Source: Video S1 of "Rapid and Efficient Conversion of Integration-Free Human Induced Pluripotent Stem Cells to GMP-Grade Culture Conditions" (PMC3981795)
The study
The authors reprogram human skin fibroblasts into induced pluripotent stem cells with daily transfections of synthetic modified mRNAs (OCT3/4, SOX2, KLF4, c-MYC, LIN28), move the lines to xeno-free, GMP-compatible substrate and media, and test the lines' pluripotency and ability to differentiate.

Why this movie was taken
It is part of the check of differentiation potential after the change of culture conditions. The line is RiPSC.BJ, made from BJ newborn foreskin fibroblasts (46 XY), after in vitro differentiation towards cardiomyocytes (BMP4 and Activin-A, then the small molecule IWR-1, in a chemically defined medium). The caption says these cells were differentiated while attached to the plate; the methods describe suspension culture, so the exact protocol here is unsure. Single greyscale transmitted-light view, no fluorescent marker. The red clock runs from 00:00:00 to 00:00:08, read as hours:minutes:seconds, so about 8 s. No scale bar; magnification, interval and day of differentiation are not stated.

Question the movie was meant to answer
Do the differentiated cells show any contractile activity, and if so, where in the field and with what timing?

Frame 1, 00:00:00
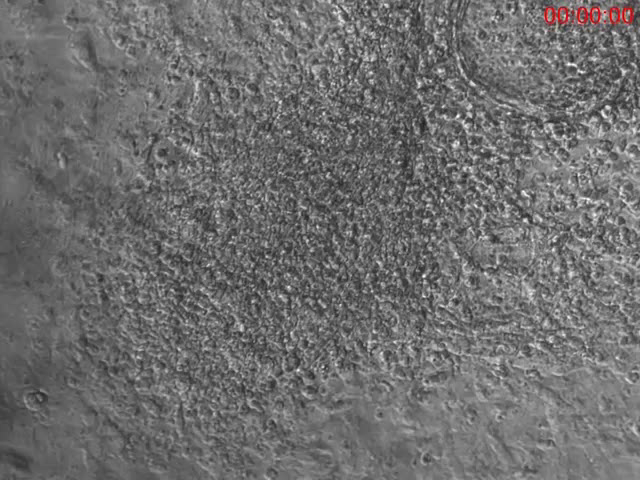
These are descendants of reprogrammed foreskin fibroblasts that have been steered towards heart muscle. In other work, BMP4 and Activin-A push pluripotent cells into mesoderm, and IWR-1 then stabilises Axin and shuts down Wnt/β-catenin signalling, which favours cardiac fate. Young cardiomyocytes made this way usually fire without nerves: pacemaker currents and calcium leaking from internal stores depolarise the membrane, L-type channels admit calcium, and sarcomeres shorten. Gap junctions pass the impulse on, so a coupled patch twitches as one and tugs on its passive neighbours. The movie asks whether any cells here have assembled that whole chain, and its roughly 8 s is long enough to catch several beats at typical rates of about one per second or slower.

At this moment the culture is a heterogeneous, attached tissue. Crowded, probably multilayered cells form a thick mass that thins to flatter cells at its margins. A rounded, sharply walled structure, perhaps a cyst or folded cell layer, adjoins it, and elongated, roughly parallel strands run along the border between the thick and thin regions. Those strands could be muscle, but stromal cells under tension would look similar. Without a marker, shape cannot identify cardiomyocytes, and one still frame cannot show contraction; rhythmic, local movement would be the evidence.

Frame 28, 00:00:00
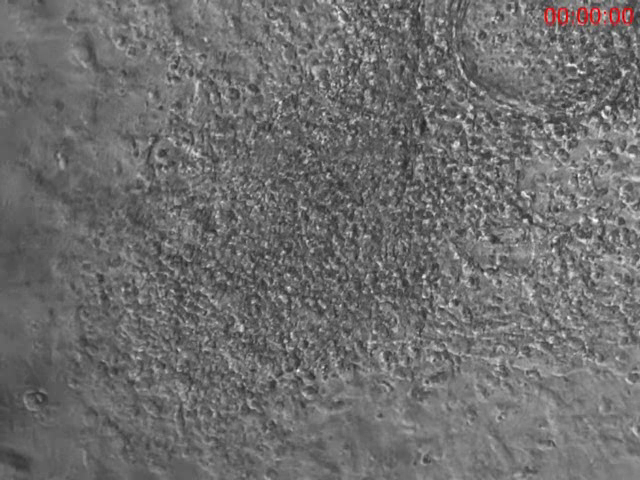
The thick mass is mechanically at rest: its crowded cells, the parallel strands, the cyst wall and the flat plate all hold their positions through this first second. If cardiomyocytes are here, they are in the quiet phase between impulses, when sarcomeres are relaxed and pacemaker current may be slowly depolarising the membrane.

The flash on the flank below the cyst-like structure is not contraction. It comes from a small clump of loose cells or debris that travels steadily over the flank toward the thin margin, while the attached cells beneath it stay still. As the clump passes and turns, its edges bend the light differently and briefly shine. Steady one-way travel without recoil points to medium flow carrying unattached material; a beating cell would move and come back.

Real contraction should instead pull attached neighbours toward a common point and let them return to where they started.

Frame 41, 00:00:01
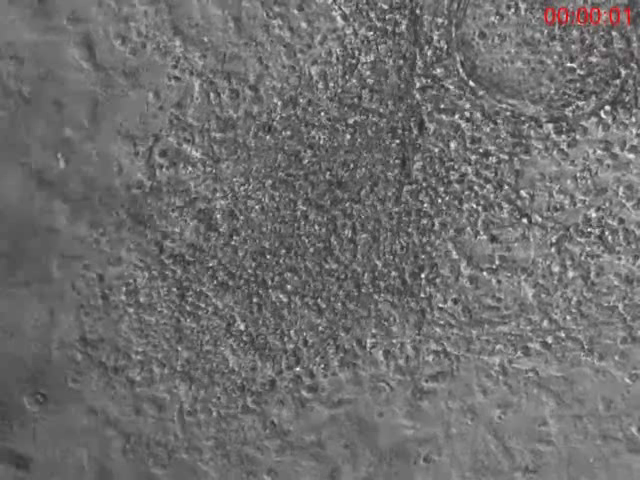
The thick mass now contracts. At about 1.2 s on the clock the cells beside the dark strands and the cyst begin to shift, and by 1.3 s the whole mass is drawn in: its opposite edges move toward each other and the part near the thin margin moves inward too, while the centre barely moves. The sides close by roughly 2% of the distance between them. This converging pull cannot come from a moving stage, drifting medium or compression, which would not drag cells in opposite directions toward one centre.

Many cells shortening almost together implies cardiomyocytes coupled into one unit, probably through gap junctions, with calcium entry through L-type channels triggering release from internal stores. The strands, flat plate and cyst wall are pulled toward the mass with a smaller excursion, as passive tissue tethered to muscle would be, and the loose ring-shaped cell on the thin margin stays put.

The earlier start near the cyst, about a tenth of a second ahead, could mark where the impulse arose, but the image is degraded just then, so I would not name a pacemaker site from it.

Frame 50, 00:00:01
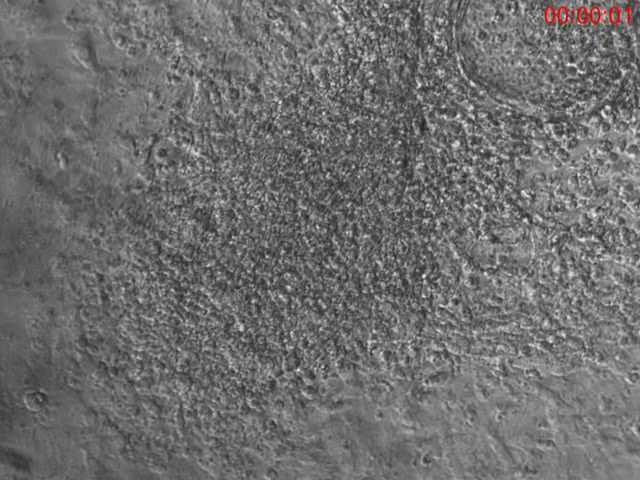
The mass holds its contraction and then relaxes, completing one beat. Its edges stay drawn in for about 0.3 s, easing slightly from the peak. By about 1.6 s the cells, dark strands, flat plate and cyst wall have nearly all gone back to their resting places, with only about a tenth of the shift left. This return to the same positions marks a beat rather than lasting rearrangement.

In relaxing cardiomyocytes, SERCA and sodium–calcium exchange clear calcium from troponin, cross-bridges let go, and stretched neighbours and matrix pull the tissue back. The recoil looks almost instantaneous, but detail also sharpens at that moment, so a smoother relaxation may have been drawn in one step.

The beat lasts about 0.4 s in all. Single cardiomyocytes filmed in another study took 0.16–0.45 s to contract and 0.2–0.6 s to relax [PMC3984432], so this is on the brisk side.

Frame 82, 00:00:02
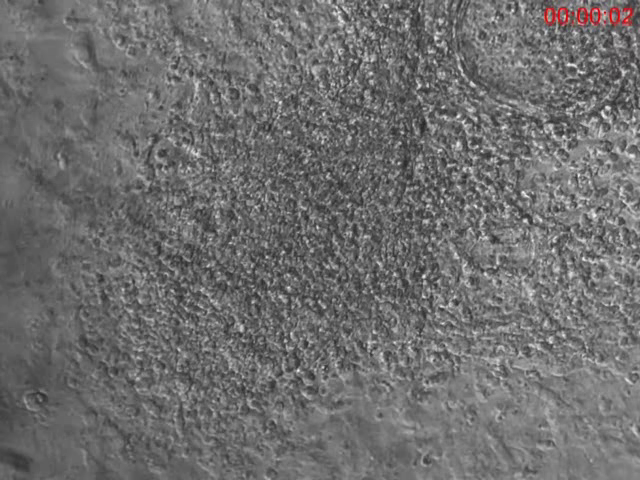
The mass rests after its first beat. The small remaining inward shift fades by about 2 s, and then the mass, dark strands and flat plate stay where they were before contraction, so the muscle has relaxed fully and the tissue has recoiled elastically.

The flash just before 2 s on the flank is the same loose clump, now farther along its steady path toward the thin margin; the attached cells beneath it do not move. It therefore says nothing about rhythm.

One patch behaves differently. In the narrow pocket between the mass and the cyst, cells that had been steady before the beat now slowly change their arrangement, without recoiling. The beat may have loosened or shifted poorly attached cells there, which then slide or settle. Because this is slow and one-way, it is probably passive rearrangement rather than muscle shortening, though one beat cannot show that the beat caused it.

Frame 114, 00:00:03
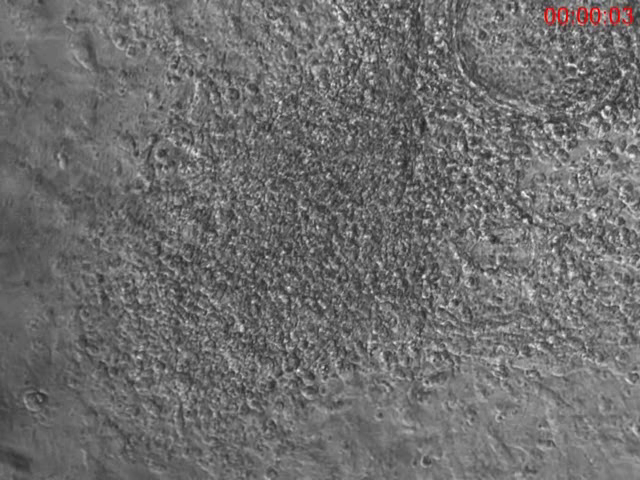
The mass stays relaxed, with no second contraction: its edges, the dark strands, the flat plate and the cyst wall all hold their resting positions. About two seconds have passed since the beat ended, so any rhythm here is slower than one beat every two seconds. Single cardiomyocytes in other work beat anywhere from 12 to 66 times a minute [PMC3984432], so a pause this long is not abnormal for such cells.

The cells in the pocket beside the cyst go on rearranging for much of the interval and settle by about 3.6 s. Their new arrangement does not revert, which supports slow sliding of loosely held cells rather than a second, weaker muscle. Along the far margin of the mass, texture softens and sharpens without any cell moving, so that is compression. On the flank, the loose clump keeps drifting over attached cells that do not move.

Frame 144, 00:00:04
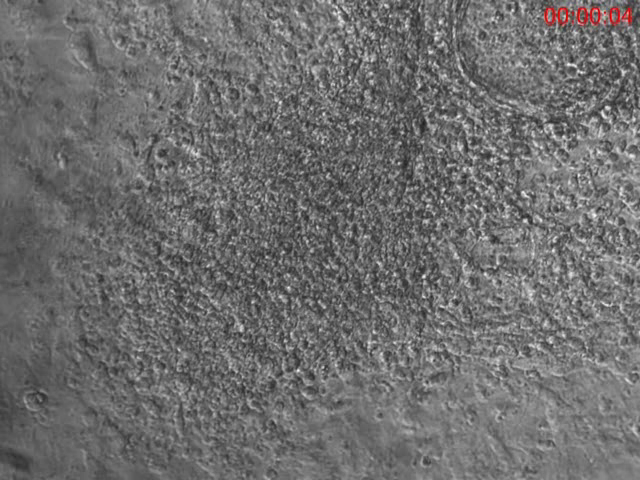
The mass remains in diastole. Its cells keep their places throughout, as do the dark strands, cyst wall and flat plate, and the pocket beside the cyst has settled into its new arrangement. The image is at its clearest for much of this stretch, and the first beat moved these same landmarks visibly, so this is real rest rather than movement lost in blur.

The pause has now lasted about three seconds since relaxation. During it, cardiomyocytes that pace themselves would be drifting slowly back toward threshold through pacemaker current and sodium–calcium exchange, both of which shape spontaneous beating in stem-cell-derived ventricular cells [PMC6042741]. A long diastole suggests weak pacemaking, a strong resting potassium current, or cooling on the microscope stage; the movie cannot separate these. One beat does not make a rate, so a second is needed from the same mass.

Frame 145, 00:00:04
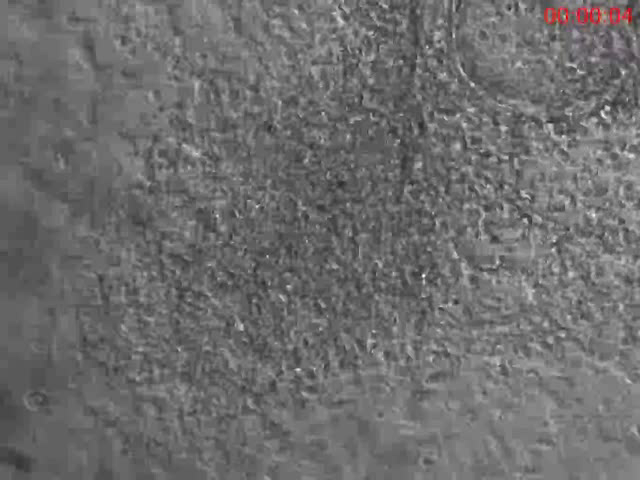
The mass contracts a second time. In this single step its opposite edges again move toward each other, the part near the thin margin moves inward, and the dark strands and flat plate are dragged with it. Cell outlines break into blocks at the same moment, thin margin included, so the blur is compression; but blur has no reason to shift cells inward from several sides, as happened in the first beat.

This beat starts at about 4.8 s, some 3.5 s after the first. The same coupled patch is therefore firing repeatedly, and the one interval available corresponds to about 17 beats per minute, within the range of other stem-cell-derived cardiomyocytes [PMC3984432]. Repetition in one place with the same geometry is what self-paced heart muscle should give. All sides appear to move together, so if the impulse spreads as a wave, it crosses the mass too fast to follow here.

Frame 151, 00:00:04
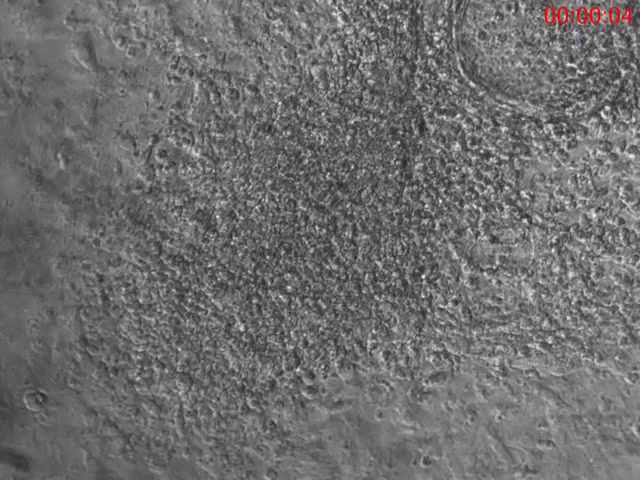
The mass holds its second contraction. As detail returns, the cells, dark strands and flat plate reappear displaced toward the centre of the mass and stay there to the end of the interval, about 0.2 s. This sharper view confirms that the shift did not come from the blur.

The pattern of pull matches the first beat closely, with the centre nearly still and the edges drawn in, so the same muscle is shortening rather than a new patch. The shift is about 70% of the held shift in the first beat. In other heart tissue, beat strength varies with how much calcium the stores have reloaded and how many cells join in, but partial redrawing of the image could also trim the apparent movement.

The small rounded cells on the flank move slightly toward the mass with everything else. Their shift is small and points toward the contracting muscle, so they are probably being tugged rather than beating themselves.

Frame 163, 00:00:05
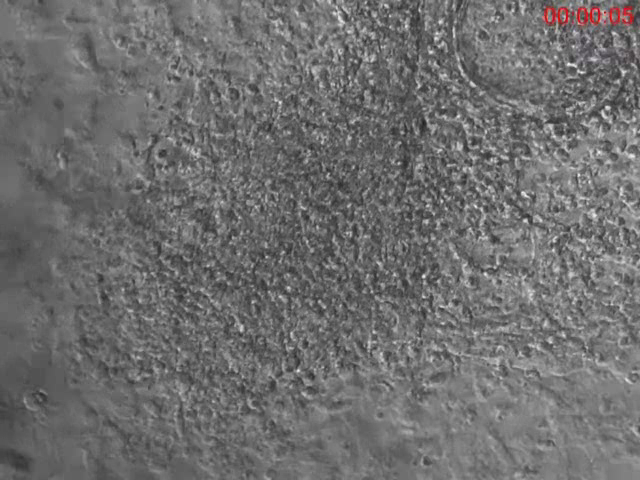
The mass relaxes from its second beat. Its edges stay drawn in for the first moments, then most of the shift is released at about 5.1 s, and the rest fades over the next 0.2 s, leaving the cells, dark strands, flat plate and cyst wall back where they were before the beat. The return is more graded than in the first beat, as expected when calcium is pumped back into the stores and the last cross-bridges let go gradually, although stepwise redrawing of the image could also divide it up.

From start to near-complete return, this beat takes roughly 0.3–0.5 s. With contraction, recoil and repetition now all seen in the same tissue, the thick mass behaves as a coupled, spontaneously beating unit. The late loss of texture reaches the thin margin as well and moves nothing, so it is compression. The pocket beside the cyst keeps its arrangement this time.

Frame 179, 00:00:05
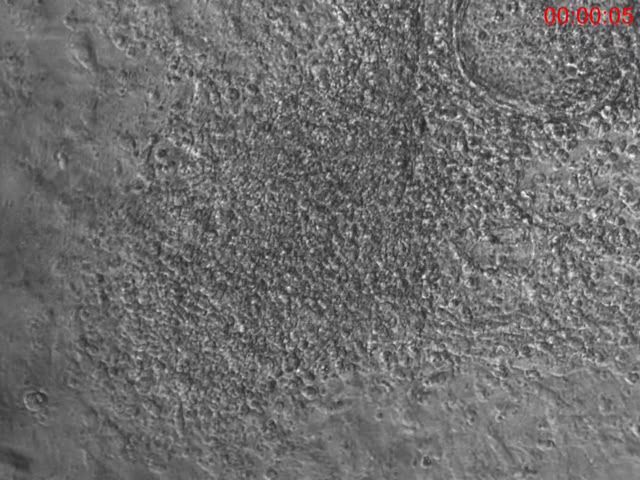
The mass is back in diastole. The round cell with a dark centre at its edge, the bright cell edges beside it, the dark strands and the cyst wall hold their resting places while texture fills in across mass and thin margin alike. These landmarks moved during the beat, so their stillness now shows that the muscle has let go.

The flat plate shows darker edges by the end, but it does not shift, so this is the image being redrawn. A blurred, out-of-focus body is also drifting above the edge of the mass toward the round cell; like the clump on the flank, it moves one way and does not disturb the tissue beneath. In the muscle, stores are probably reloading with calcium, and the membrane is set for the slow climb to the next impulse.

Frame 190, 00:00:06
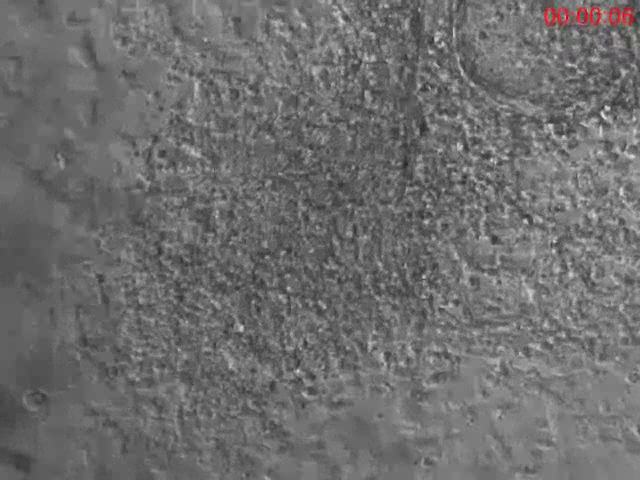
The mass stays at rest, about a second after its second beat ended. The round cell with a dark centre, the dark strands and the cyst wall hold their positions, and no inward pull begins. The abrupt loss of texture at the end reaches the thin margin too, and unlike the blur that accompanied the last beat, it comes with no convergence of the edges of the mass.

That contrast separates compression from contraction here: in a beat, opposite sides move toward each other whether the image is sharp or not. The bright edge that stands out below the flat plate in this last view is therefore best read as a cell edge left visible by uneven blurring, not as muscle tilting cells. A quiet spell is expected, since the pause between the first two beats was over three seconds.

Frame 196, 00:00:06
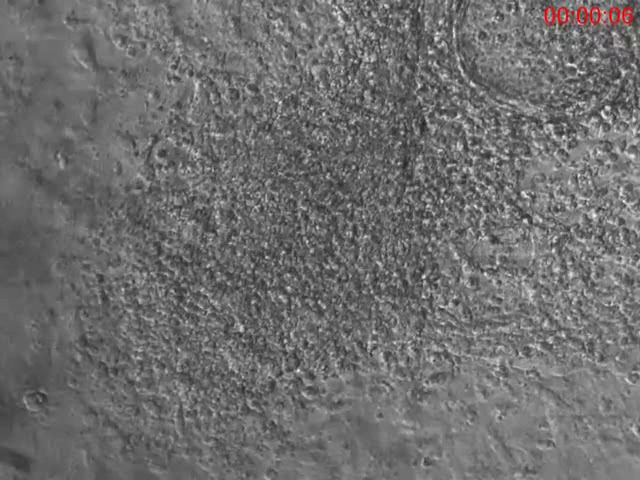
The mass remains relaxed. As detail recovers, the cyst's lower wall, the plate's rim, the dark strands and the round cell with a dark centre all reappear in their resting places, so nothing was pulled and released during the blur. The bright edge below the flat plate stays in place and fades into the surrounding cell texture, which confirms it as poorly drawn cells.

A held contraction can also be set aside, since both earlier beats displaced the whole mass plainly and no such shift is present now. The muscle is in the long pause between impulses. Nothing in this fraction of a second tells what sets its length.

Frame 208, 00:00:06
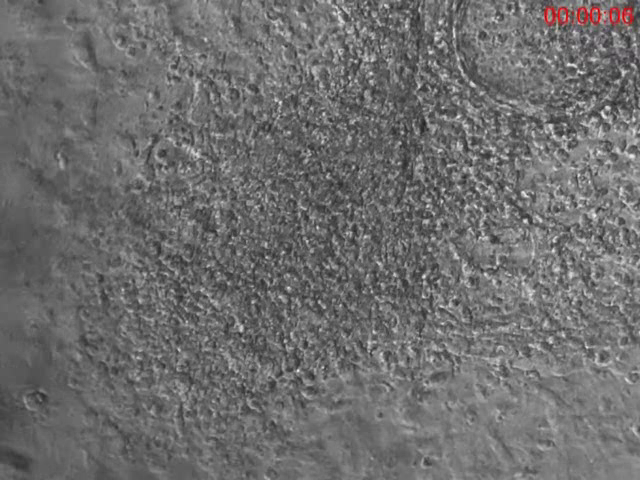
The mass is still in diastole, and the change at its far edge is not a beat. The cell edges beside the round cell with a dark centre brighten partway through, but neither they nor the round cell move, and the rest of the mass is not drawn in. As this happens, the blurred, out-of-focus body that has been drifting along the edge of the mass passes over these cells. Together with recovery of image detail, that probably explains the brightening: material in the medium above refracts the light on its way through the tissue.

During both real beats this corner shifted slightly inward along with the whole mass, as attached tissue should. A change in brightness alone, at one spot, without displacement, is the pattern to distrust in this culture. The flat plate's rim is also redrawn without moving, so there is no sign of two sites firing together.

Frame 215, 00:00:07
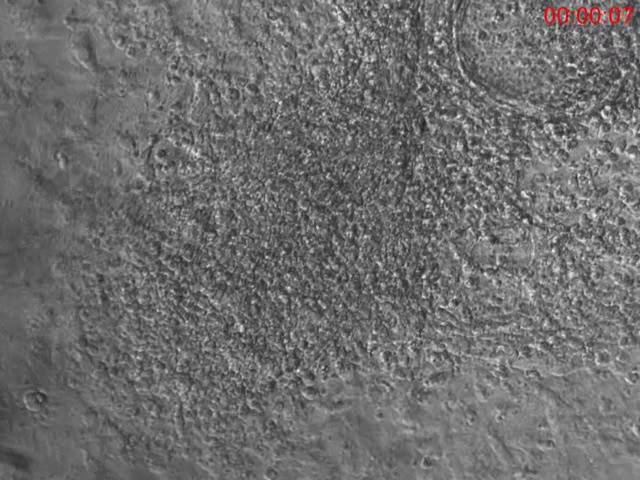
The mass does not contract as the clock passes to 7 s. The bright cell edges, the round, dark-centred cell, the dark strands, the cyst wall and the flat plate all keep their places. The finer outlines that appear partway through are accompanied by a faint dark band in the thin margin, so they reflect the image being redrawn rather than cells changing shape.

About two seconds have now passed since the second relaxation. The previous pause was longer, so this quiet is consistent with the slow rhythm suggested by the two beats and does not mean the muscle has stopped.

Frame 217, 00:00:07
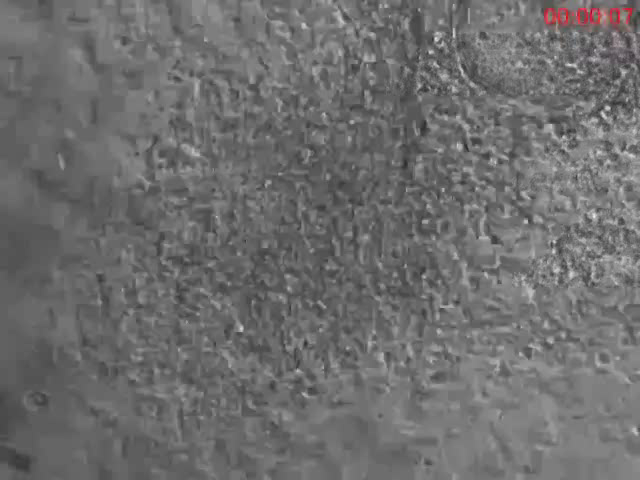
The mass remains at rest, although this view degrades sharply. Cell outlines break up across mass and thin margin alike, yet the edges of the mass do not move toward each other. The blur resembles that at the start of the second beat, but without the inward pull, so it is compression alone.

Part of the cyst and part of the flank keep a grainy texture while their surroundings are smoothed. Nothing there is displaced, so uneven compression is enough to explain it. In tissue this well coupled, a beat should show across the whole mass, not as grain in one corner.

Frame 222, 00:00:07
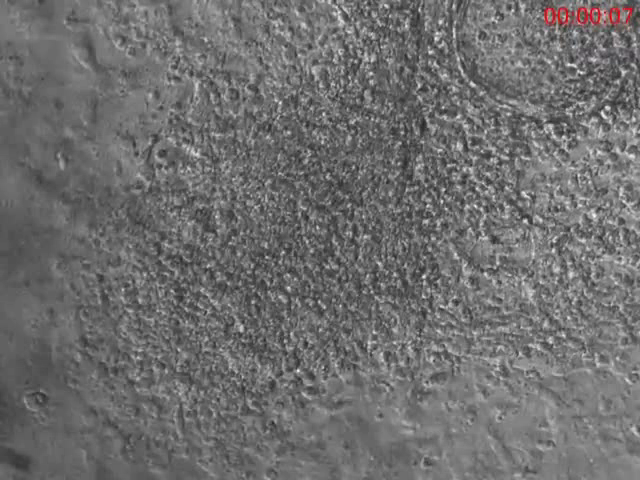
The mass is still relaxed as detail recovers. The flat plate, cyst wall and dark strands return along their resting lines, and the bright point and the round, dark-centred cell hold their positions, so no twitch was hidden in the blur: a beat of the kind seen twice would have lasted longer than the worst of it and left the cells displaced on its return. The grainy patches merge into ordinary cell texture, which settles them as compression.

The pause since the second beat is now a little over two seconds. The muscle is presumably still climbing toward threshold; nothing visible marks that electrical change, because membrane voltage and calcium have no marker here.

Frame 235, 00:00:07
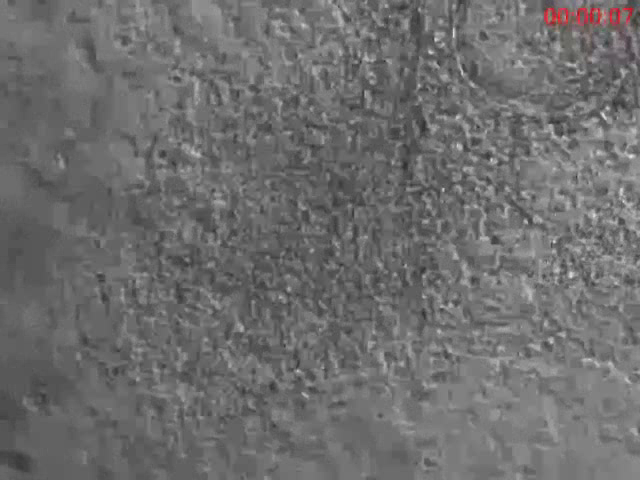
The mass rests through this half-second. While the view is clear, the round, dark-centred cell and its bright neighbours keep their spacing, as do the cyst wall and dark strands. Texture then collapses abruptly, thin margin included, but the edges of the mass are not drawn in, so no beat accompanies it.

A new bright edge stands out where the flank meets the thin margin. It belongs to the loose clump that has been carried over the flank since the start, still travelling in the same direction at much the same pace. Its steady passage over attached cells underlines that medium flow, not muscle, produced all of the flashes on that side.

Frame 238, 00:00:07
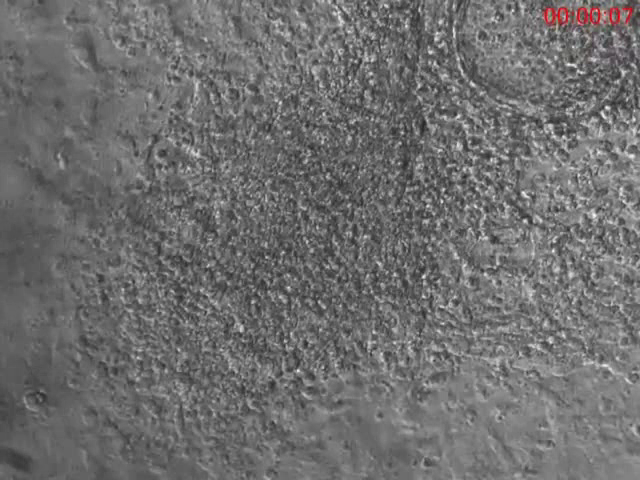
The mass remains in diastole as its cells become visible again. The round, dark-centred cell, its bright neighbours, the cyst wall, dark strands and flat plate all return to their resting lines, and detail fills in over the thin margin too, so this is recovery from compression with no recoil to follow.

Almost three seconds have passed since the second relaxation. If the first interval is a guide, the next impulse should come around half a second from now; a clear delay would point to an irregular or slowing pacemaker.

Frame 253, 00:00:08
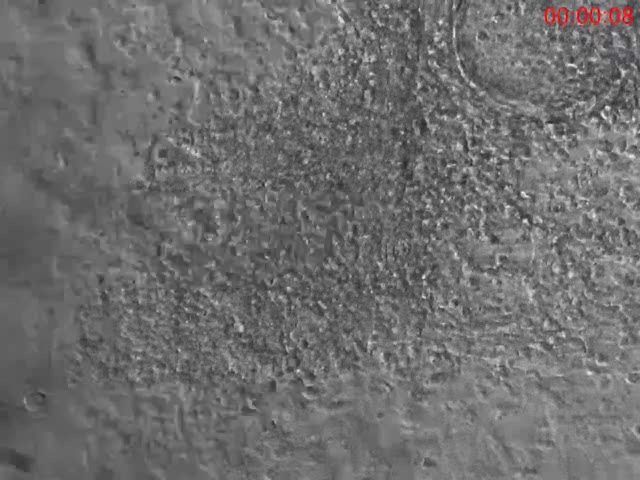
The mass stays relaxed to the end of this interval. In the clear view that fills most of it, the round, dark-centred cell keeps its spacing from its neighbours and from the loose cell on the thin margin, and the cyst wall, dark strands and flat plate hold still. Texture then breaks into blocks, most completely over the thin margin, without the edges of the mass converging.

The pause since the start of the second beat is now about as long as the whole interval between the first two, roughly 3.6 s, so a third beat is due. Its absence so far fits a small cycle-to-cycle variation, which is usual in young, self-paced muscle, or gradual slowing. Two beats give one interval, so these cannot be told apart. The repeated collapse of detail should not be taken for the rhythm; only the two episodes in which the mass was drawn inward and released are beats.

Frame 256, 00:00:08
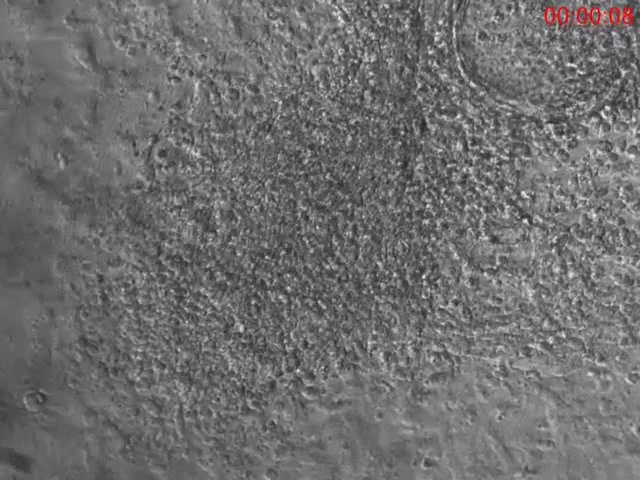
The mass is still at rest as detail returns. The round, dark-centred cell, its bright neighbours and the loose cell on the margin reappear with the same spacing, and the cyst wall, dark strands and flat plate return along their resting lines. Texture comes back over mass and margin alike, so this is recovery from compression, with no inward pull.

The wait since the second beat began, about 3.7 s, now slightly exceeds the interval between the first two. The pacemaker is therefore not perfectly regular, or the next impulse is only a little late. The tissue has still shown two complete beats, each drawing the thick mass inward and releasing it. That is good functional evidence of spontaneously active heart muscle, although no cell has been identified by a marker.

